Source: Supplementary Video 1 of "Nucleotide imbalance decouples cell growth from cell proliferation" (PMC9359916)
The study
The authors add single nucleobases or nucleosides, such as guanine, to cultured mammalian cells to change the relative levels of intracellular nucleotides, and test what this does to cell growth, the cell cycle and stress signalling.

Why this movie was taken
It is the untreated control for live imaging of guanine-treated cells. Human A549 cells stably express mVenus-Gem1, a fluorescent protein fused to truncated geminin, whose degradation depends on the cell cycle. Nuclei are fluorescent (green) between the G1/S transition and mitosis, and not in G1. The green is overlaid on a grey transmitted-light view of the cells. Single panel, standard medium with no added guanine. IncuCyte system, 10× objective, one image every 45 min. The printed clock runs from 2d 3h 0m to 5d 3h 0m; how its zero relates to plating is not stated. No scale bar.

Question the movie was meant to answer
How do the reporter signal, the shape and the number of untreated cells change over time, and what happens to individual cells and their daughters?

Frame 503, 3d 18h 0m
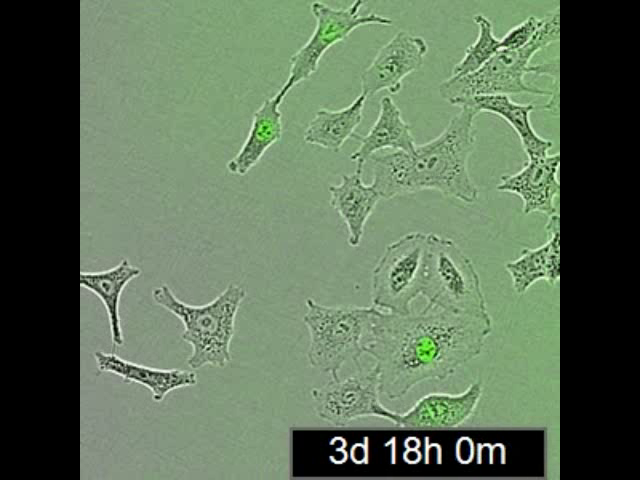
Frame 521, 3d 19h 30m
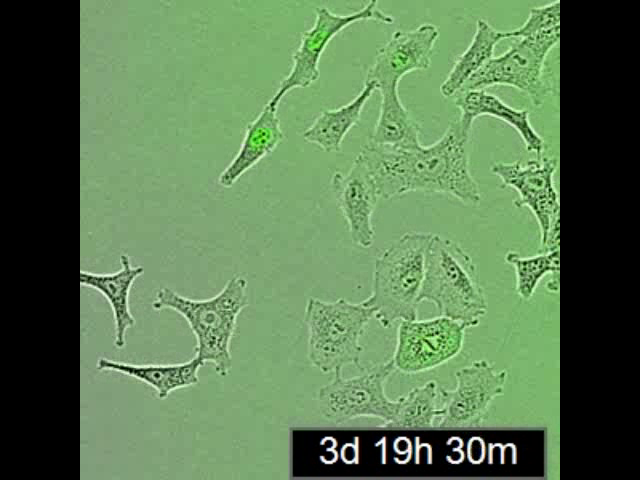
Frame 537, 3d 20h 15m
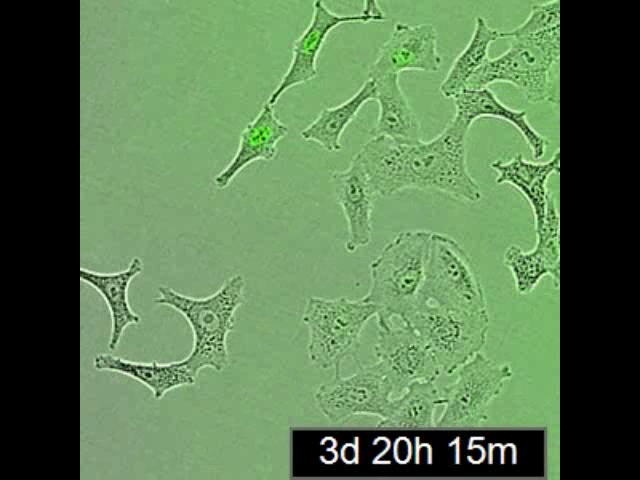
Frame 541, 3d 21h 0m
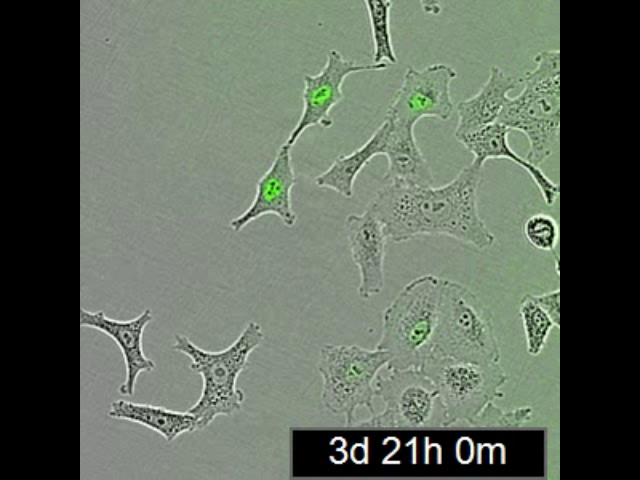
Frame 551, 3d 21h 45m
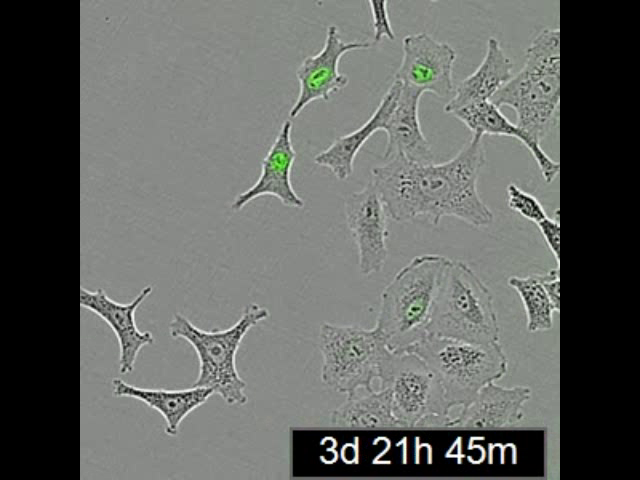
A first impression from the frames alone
In two families, one sister re-enters the cycle quickly while the other stays dark and undivided. Seen: the upper left broad cell regains nuclear mVenus-Gem1 about 5-7 h after birth and divides by 4d 6h 45m, while the sister in the same dome-shaped footprint stays dark and undivided to the end (about 37 h). The upper elongated cell's daughters also split: one lights after about 6 h and divides by 4d 2h 15m, the other stays dark and undivided for about 38 h. Established: daughters can differ in CDK2 activity and p21, and maternal replication stress can send daughters into quiescence. Inference: endogenous replication or nucleotide stress in the untreated mother, inherited unequally, could produce the split. This matters here because an untreated subpopulation that is already arrested would affect the guanine comparison.

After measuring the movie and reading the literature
Untreated sister cells sometimes split: cycling versus resting
In this one untreated lung-cancer cell movie, 2 of 9 sister pairs gave one daughter that soon divided again and one that showed no sign of a new cycle for about 38 hours, but such resting daughters are already known in this cell line and the splits are no commoner than chance would give.

The cause of the split is untested: this movie carries no p21, CDK2, EdU or damage marker, and the one test it allows, whether splits exceed chance, came out negative. What is seen is that 2 of 9 sister pairs in one untreated A549 movie split.

I followed two families image by image. In the first, a broad cell divided at 3d 12h45-13h30. Its left daughter became green 5-6 h later and divided by 4d 6h45. Its right daughter, recognisable by its nucleoli, showed no sustained signal and never rounded up in the remaining 37.5 h. In the second, the elongated cell's upper daughter lit after 6 h and divided by 4d 2h15, while its spindle-shaped sister stayed dark and undivided for 38 h. Peak signal was 92 and 123 in the cycling sisters, against at most 6.7 and 5.3 in the dark ones; empty background reached 5.5, so the first dark cell passes it marginally at two points.

Darkness alone is not proof of G1: a far-left lineage divides without turning green. The two dark sisters differ, because their mothers and sisters were bright and they also failed to divide. Long G1 or G0 is the best reading (about 90%), but the movie ends too soon to call it permanent arrest.

Of nine pairs, six had both daughters divide, two split and one had both dark. Dealing four dark fates at random among eighteen daughters gives about 3.3 splits (small, by eye, pairs partly related). The counts need no asymmetric inheritance and cannot exclude it. No other untreated movie exists to repeat this.

The source paper does not discuss untreated sisters. It plots untreated daughters as 100% successful division and untreated G1 up to about 25 h; these two cells lie outside that range. Its Methods tracked only cells green in the day before treatment and stopped at the second generation's division, which may exclude at least the second family; whether this field was counted is unknown. This is a modest caution about the baseline, not a threat to the large guanine effect (inference).

The biology is known. About 21% of untreated A549 cells enter a p21-dependent low-CDK2 state after mitosis (PMC11876327). Single-daughter arrest and asynchronous sister decisions are reported in other untreated cells (PMC5364389; PMC8703172). What is left is one more example. CDK2, p21 and 53BP1 reporters in many tracked pairs would decide the cause.

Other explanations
1. Mistaken sister identity: both births are seen as adjacent pairs and the dark cells were followed at 45-90 min steps with no evident swap; about 3%.
2. Reporter loss in the dark sister: for it, reporter-silent dividing cells exist here; against it, both mothers and both sisters were bright, and the dark sisters also failed to divide for more than twice the sister's cycle; about 5% as a full explanation.
3. Crowding/contact: family A's dark cell ends inside the colony, but family B's sits by open space, and both pairs diverged by 5-6 h after birth while the field was sparse; about 5% as sole cause; may prolong the A arrest and the middle dark pair.
4. Random, unlinked commitment to long G1 without inherited stress: fully compatible with the census; about 40%.
5. Nucleotide stress in the untreated mother: no data in this movie; about 5-10%.
6. Display, focus or bleaching artefact: lit sisters in the same frames argue against it; under 1%.
Rivals 4 and 5 concern cause and overlap with the long-G1 reading.

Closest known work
Nearest: PMC11876327 (opened): untreated A549 cells; about 21% show low CDK2 after mitosis, p21-dependently; spontaneous quiescence downstream of replication stress. Same: cell line, untreated, similar fraction. Differs: CDK2/PCNA sensors; no sister-pair statement in the passages I read. Left as new: only that 2 of 9 sister pairs in this A549 movie split, which is an example, not a principle.
PMC5364389 (opened): unperturbed cells; S-phase damage in the mother raises p21 and gives 'twin arrest' or 'single arrest' of daughters, the latter proposed to reflect asymmetric inheritance; 29% of mitoses (41/142) give one 53BP1-positive sister; sister G1 lengths correlate (R=0.53). Same: split pairs. Differs: mechanism markers; no A549 passage returned.
PMC8703172 (opened): asynchronous sister decisions in untreated 3T3 (20-40% of cells entering G0) and in prostate cancer cells. Same: phenomenon; differs: cell types and reporter.
PMC10359942, PMC12176655, PMC6039982 (abstract openings only): daughter fate under nutrient limits; heritable replication damage; A549 pedigrees under toxin.

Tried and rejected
Reporter silencing as the explanation (silent dividing cells found at far left, but they divide; the A and B dark cells do not). Bleaching, focus, repeated frames and green-haze frames (lit sister in same image is the control; haze removed by local background). Excess of split pairs over chance (none: 2 seen, 3.3 expected). Left out of the census: the upper green cells dividing at 2d 10-13h and the daughters of family B's lit cell, because identities become ambiguous; the lower-right cell's daughters under the clock label; the reporter-silent left lineage; cells at the right edge. The census was by eye, one reader, with related pairs (not fully independent), so the shuffle is only a rough guide.

